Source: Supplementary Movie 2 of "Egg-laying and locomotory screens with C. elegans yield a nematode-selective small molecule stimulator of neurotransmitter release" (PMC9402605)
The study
The authors screen a library of small molecules, already known to be active on worms, for those that alter the egg-laying and movement of the nematode Caenorhabditis elegans, looking for candidate compounds against parasitic nematodes. One of the compounds followed up is called nementin-1.

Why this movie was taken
It is an example from the survey of movement on compound. Wild-type C. elegans (strain N2) is filmed on solid agar medium containing 60 µM nementin-1, after 80 min on the plate (printed label: "60 µM nementin-1 80 mins"). Single panel, greyscale transmitted light, no fluorescent marker; the survey used a stereomicroscope, young adult or late L4 worms and agar seeded with E. coli. The solvent-only (1% DMSO) control is a separate movie. Scale bar 100 µm (printed "100 µM"). Frame interval and playback speed are not stated; there is no running clock, and many frames are duplicates.

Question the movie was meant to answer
How does a wild-type worm hold and move its body after 80 min on this compound?

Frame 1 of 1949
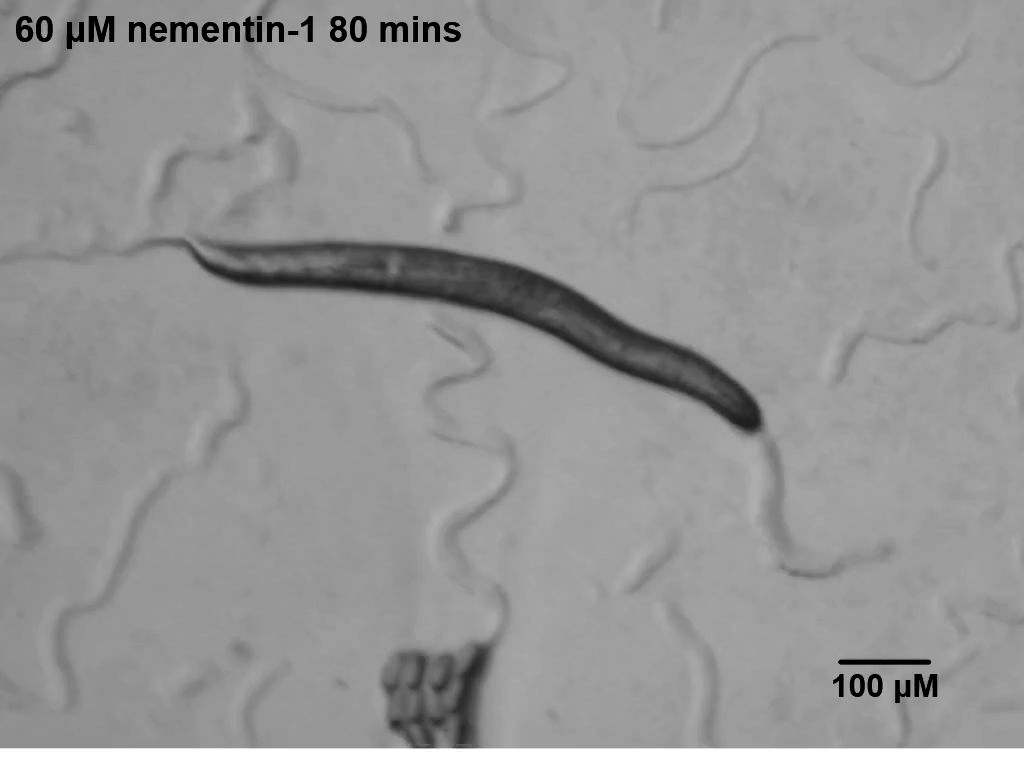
The system is the neuromuscular circuit that bends a single *C. elegans* hermaphrodite. Four longitudinal bands of body-wall muscle, two dorsal and two ventral, pull against a pressurised body and elastic cuticle. Cholinergic motor neurons excite muscle on one side while, through GABAergic neurons, they relax the opposite side. Normally this alternation, coupled along the body by stretch feedback, sends bends from head to tail in forward crawling and from tail to head in reversal. A compound that shifts transmitter release, muscle tone or the command neurons choosing direction should therefore alter bend depth, rhythm, body length or direction. This movie probes such changes after 80 min on nementin-1.

At this moment the worm holds a long, shallow posture: the tapered end, the tail, is nearly straight, and only gentle curves run toward the blunt end, probably the head. The body is neither coiled nor obviously shortened, so strong contraction of all muscle is not apparent. Grooves in the agar continue beyond both ends, so worms have travelled here, but one frame cannot give direction or show paralysis. Many nearby tracks are more deeply wavy, though who made them, and when, is unknown. Egg-sized ovals clustered nearby may be laid eggs, with no evidence that this worm laid them.

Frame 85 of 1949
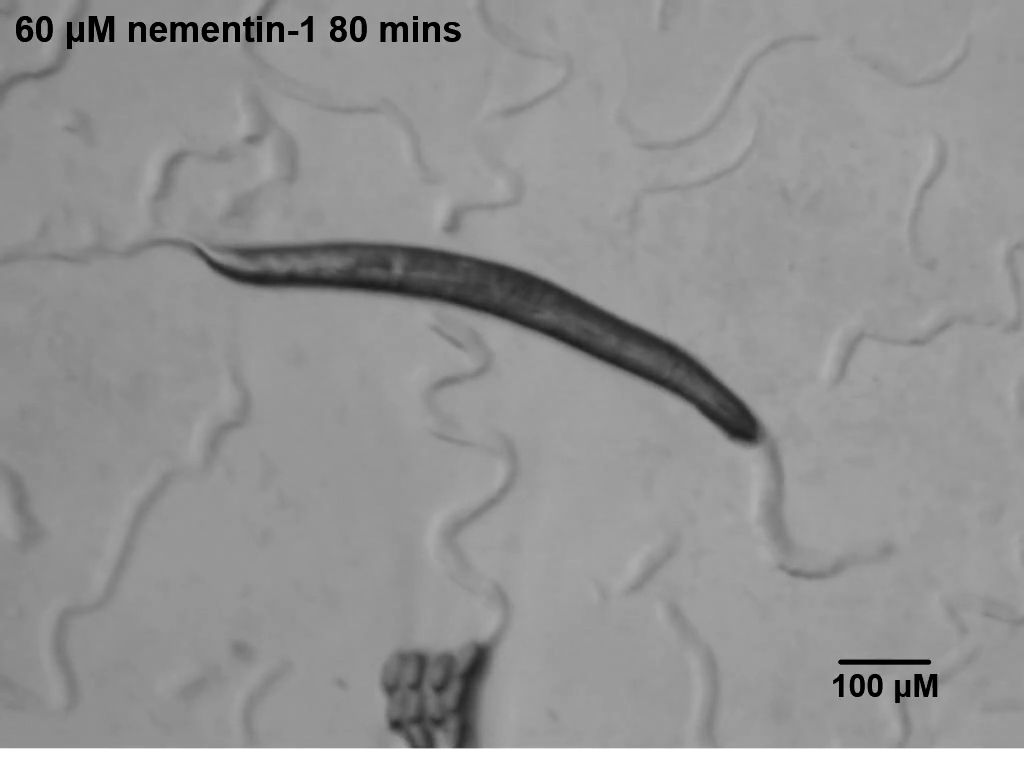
The probable head region changes its balance of muscle activity, which rules out complete paralysis, but the bend does not grow into a crawling wave. Early in the interval, the shallow counterbend behind the head flattens as the bend nearer the tip sharpens. The front then settles into a longer, shallower curve and stays almost still. The rear slides forward along its groove by about 12 µm and the midbody by about 6 µm, so the trunk between midbody and neck shortens by roughly 10 µm, or 4%. Bending alone would not shorten the body along its midline, so muscles on both sides have probably gained some tone, while the head itself keeps bending. Weak motor-neuron coupling could explain why no bend passes backward, but so could an ordinary pause, and the brief interval cannot separate them.

By the scale bar the worm is roughly 0.65 mm long and about 60 µm wide. That length could mean a late L4 or some steady contraction of all muscle, though a width of about 9% of body length does not look unusually stout.

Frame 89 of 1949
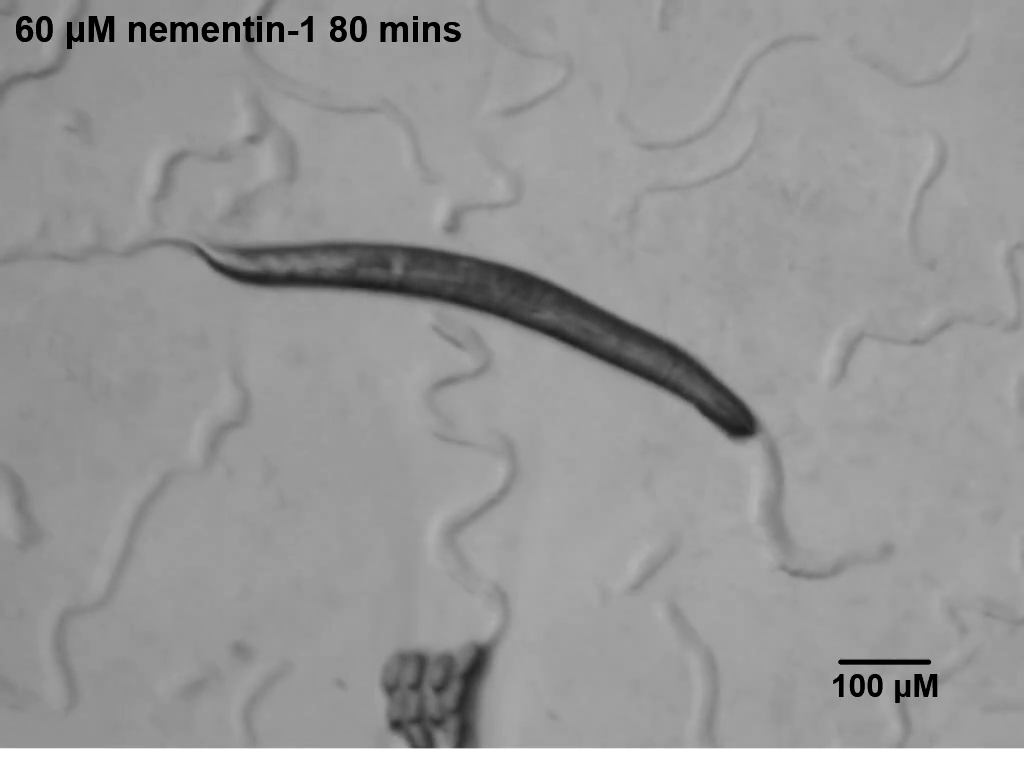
The nose muscles make only a very small adjustment here, and the rest of the motor system holds its posture. The tip of the probable head draws back and shifts slightly, by roughly 5 µm, under 1% of body length, while the arc behind it and the tail stay in place. A movement confined to the tip fits a brief change in head and neck muscle activity. These muscles have finer motor control than the rest of the body, so the head can move without the body bending. A slight shortening of the anterior would look much the same.

No bend passes backward and the worm does not travel, so this is neither a reversal nor a forward step. The long arc is therefore still being held, by balanced muscle tone or simply by passive cuticle and the agar groove. Four frames are too few to separate a drug effect from an ordinary pause.

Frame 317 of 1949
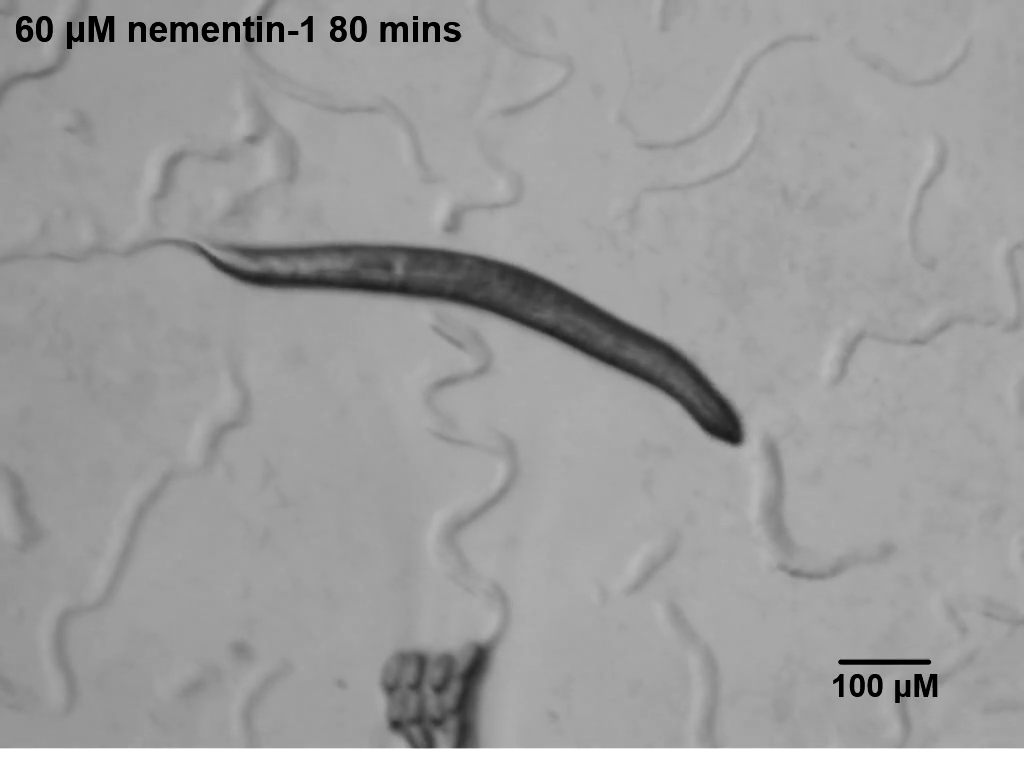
The head motor circuit is still bending the worm alternately to both sides, but this activity is not becoming travel. The head first bends sharply to one side, swings hard to the other, partly returns with its tip deflected back, then bends again to the second side, now with a shallow counterbend in the neck. This supports the blunt end being the head, and shows that its muscles can both contract and release.

In other work, cholinergic SMD and RMD neurons, with GABAergic RME neurons limiting bend depth, drive such swings, and stretch-sensitive B-type motor neurons carry bends backward. Here the bends fade in the neck.

The trunk is not idle, however: it twice lengthens and then shortens along its own axis. Each time the rear first slips back, by about 12 and then 8 µm, as the front trunk extends, and then slides forward by about 13 to 16 µm as the front shortens by roughly 5%. Muscles on both sides probably release and contract together in these cycles, which is different from the one-sided alternation that makes a crawling bend. The nose ends roughly 20 µm back from its starting point and the rear slightly forward, so the worm ends shorter. Passive sliding as the head swings could contribute, and a normal pause with head searching would give the same head movements.

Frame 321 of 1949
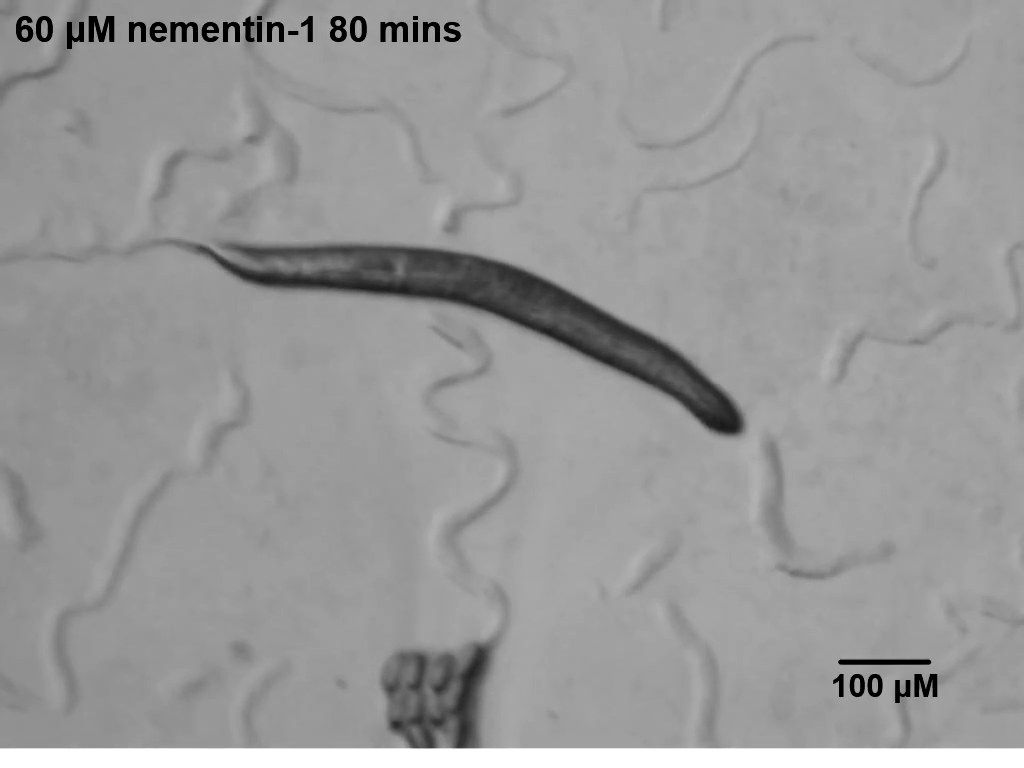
The worm briefly shortens from both ends. The tail slides about 6 µm toward the midbody while the front trunk moves back by up to 5 µm, and a landmark in the midbody shifts only about 1 µm. The front from midbody to nose loses about 2% of its length. A pull inward from both ends is neither a forward step nor a reversal, which would carry head and tail the same way. It is best explained by muscle on both sides contracting together, so that cholinergic excitation was probably not balanced by GABAergic relaxation of the opposite side at that moment. In acr-2(gf) mutants that imbalance causes spontaneous shrinking, called convulsion (PMC2787625), but a single twitch this small does not establish it here.

At the same time the head muscles partly release their last bend, and the nose swings sideways by about 9 µm. The trunk behind it moves slightly the opposite way, which fits either activity passing backward or a stiff body pivoting as the head moves. The body contraction of a defecation cycle is another possible cause of brief shortening.

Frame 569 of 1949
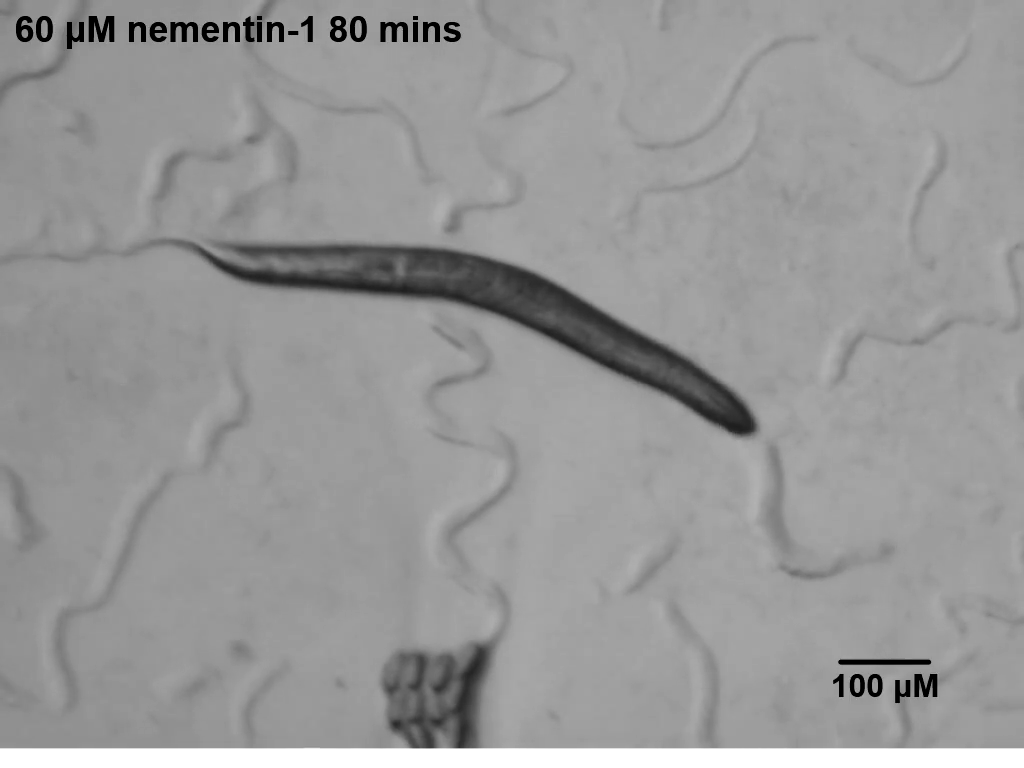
The body-wall motor system produces a large stretch and recoil of the whole worm, with no lasting travel. First the midbody moves forward by about 10 µm and the rear by nearly 20 µm while the head muscles release their last bend. Then the midbody and rear slide back by roughly 20 to 25 µm, while the nose stays extended about 40 µm ahead of its start. The trunk between midbody and neck therefore lengthens by about 40 µm, or 13% along its midline. Unbending cannot account for that, so muscle on both sides has probably relaxed, letting internal pressure and elastic cuticle push the ends apart.

The same stretch then shortens by almost as much as the midbody and rear move forward by about 10 µm and the nose draws back. Both sides probably regained tone together, since one-sided contraction would mainly bend the body. During this the head bends first to one side and then to the other, and the standing curve at the front of the midbody tightens without travelling to the tail. The worm thus spends much of its effort changing length instead of passing a wave. A forward effort cancelled by backward drive could contribute, and ordinary dwelling is not excluded.

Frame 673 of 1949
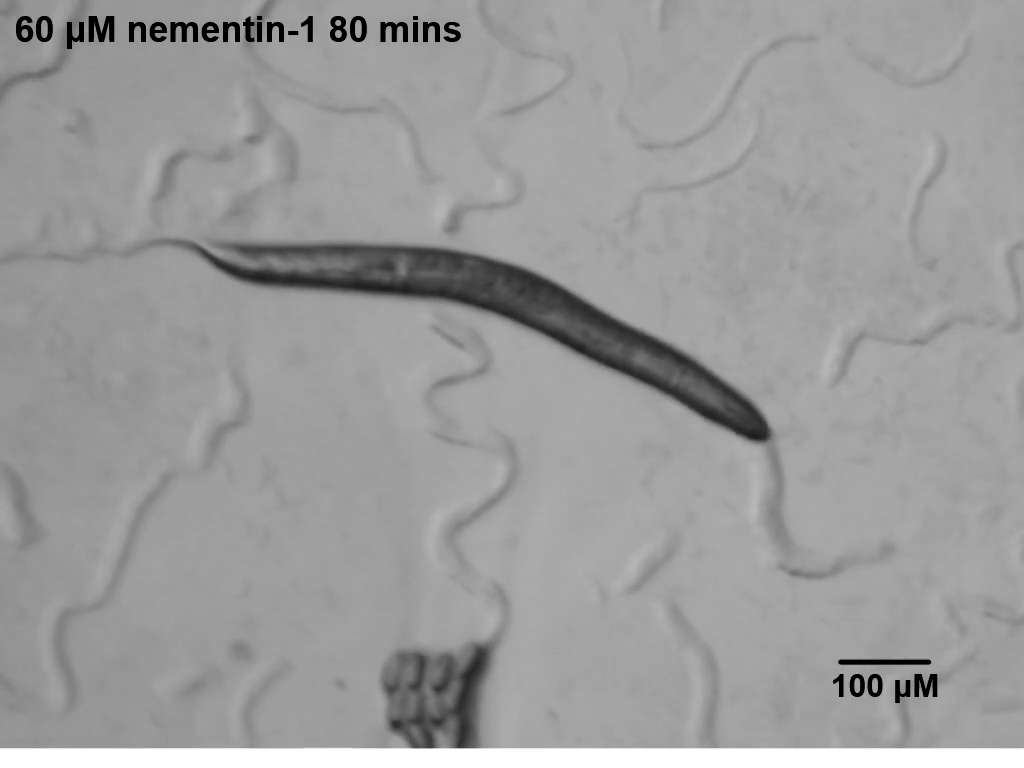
The head and neck muscles unbend the anterior and let it lengthen, while the rest of the motor system keeps its hold on the midbody and tail. Most of the change comes early: the head loses its bend and the nose advances by roughly 20 µm, then creeps and almost stops. Near the end the head bends again toward its earlier side, a faint counterbend forms in the neck, and the nose slips back by about 5 µm.

A pale landmark in the midbody and the tail tip do not move detectably, so this is local extension and not a forward step. Straightening a shallow bend accounts for only part of the gain. The rest probably reflects falling muscle tone on both sides, with internal pressure and elastic cuticle pushing the nose out, so the anterior is not locked in contraction. The standing bend at the front of the midbody persists without travelling backward. That again fits weak coupling to the trunk, though a normally dwelling worm could do the same.

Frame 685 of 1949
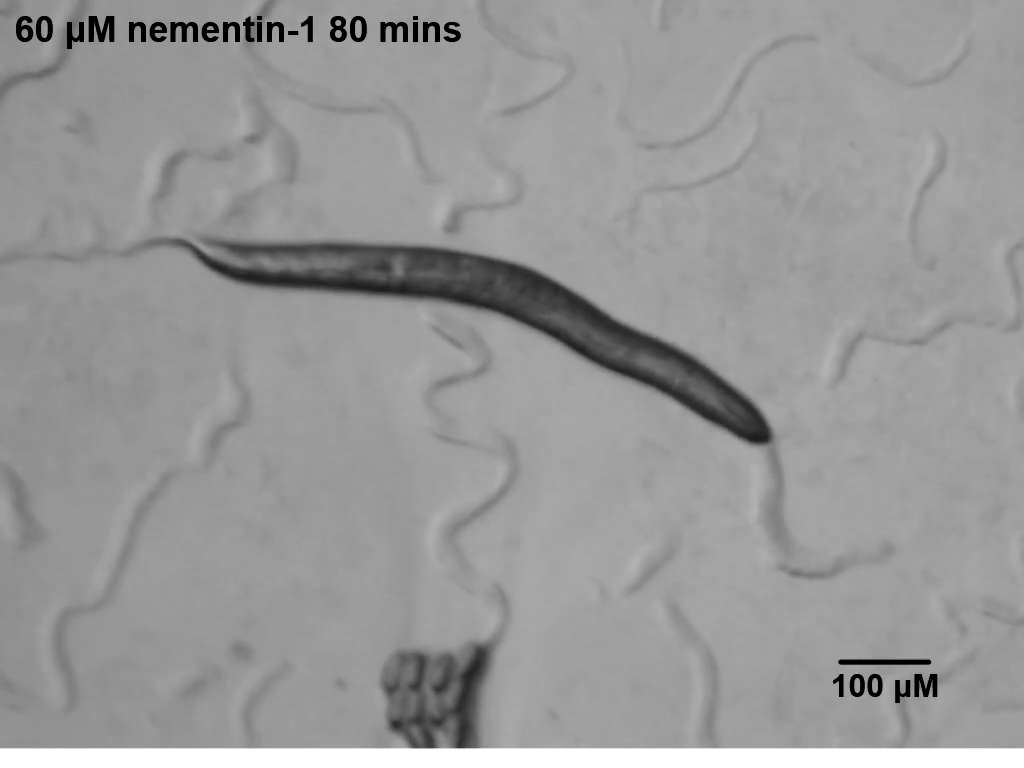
The worm's motor circuit now builds a real counterbend in the front trunk. The faint neck bend deepens early in the interval, mostly by frame 679, and then holds. It lies about 200 µm behind the nose, nearly a third of the way along the body, so opposing muscle bands are contracting and relaxing well behind the head. This weakens the idea that activity dies out in the neck. Motor-neuron coupling may be carrying it backward, although passive buckling against the midbody bend could look similar.

The rear slips back along its groove by roughly 9 µm and the midbody by 7 µm, while the nose stays in place or edges forward. The front from midbody to nose therefore lengthens by about 10 µm, a little over 2%, even as it bends. This is not a coordinated reversal, which would draw the head back too. Muscle tone on both sides has probably fallen, letting pressure and elastic cuticle extend the body from both ends. The standing midbody bend does not move on toward the tail, so the undulation remains incomplete.

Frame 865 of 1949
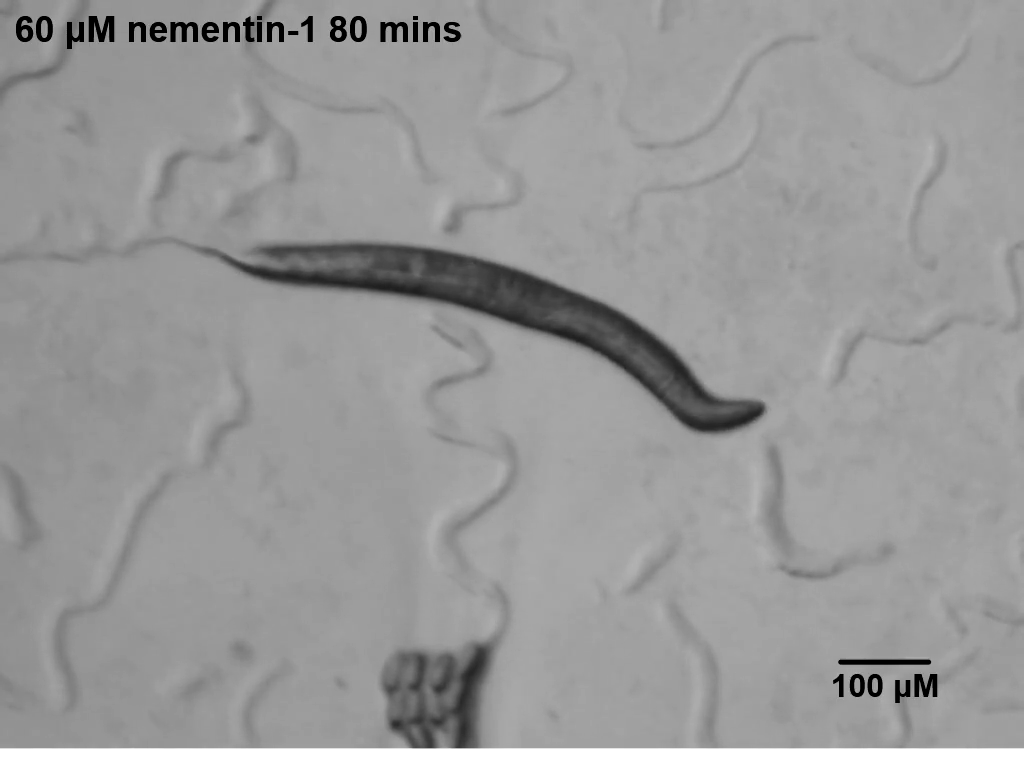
The motor system now makes its most convincing attempt at forward crawling so far. The head muscles first sharpen a bend just behind the head while the nose swings aside and draws back, and the previous front-trunk counterbend flattens where it stands instead of moving tailward. After a near-pause, activity picks up: the head swings hard to the other side, and the bend behind it moves back into the front trunk, where it merges with the midbody curve into one long arc. The midbody slides forward by about 23 µm and the rear by a little more, exposing more groove behind it.

A bend moving backward while the body moves forward fits B-type motor-neuron drive, so I should soften my "weak coupling" reading: coupling works at least through the anterior. The posterior still follows nearly straight, as if pulled along.

The nose makes no matching gain, because the front from midbody to nose shortens by about 8% along its midline. The new head hook cannot explain this, as the trunk behind the neck shortens too and does so before the hook is complete. Muscles on both sides have probably contracted together, so part of the forward drive is spent compressing the worm.

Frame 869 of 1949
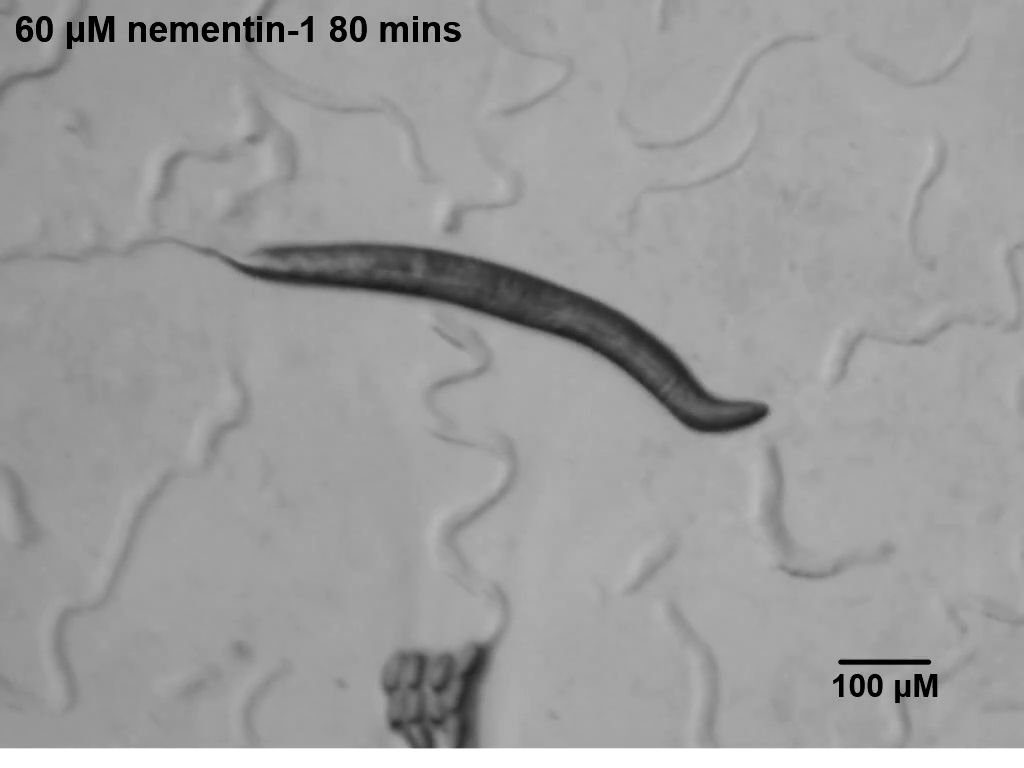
The forward effort now fades into a small extension of the front, with the head muscles keeping most of their hook. The nose advances by about 5 µm as the hook opens very slightly. A pale line across the body roughly 115 µm behind it, possibly near the back of the pharynx, moves forward by a similar amount. The midbody landmark and the tail tip do not move detectably, so the stretch between that line and the midbody has probably lengthened.

This means the nose is not simply swinging: the front moves together while the trunk behind stays put. Muscle tone there may have fallen on both sides, letting internal pressure and elastic cuticle push it out after the preceding effort, although a weak residual forward push could look the same. The long arc does not move on toward the tail. Forward drive therefore appears to stall after one partial step, but four frames cannot show whether it will resume.

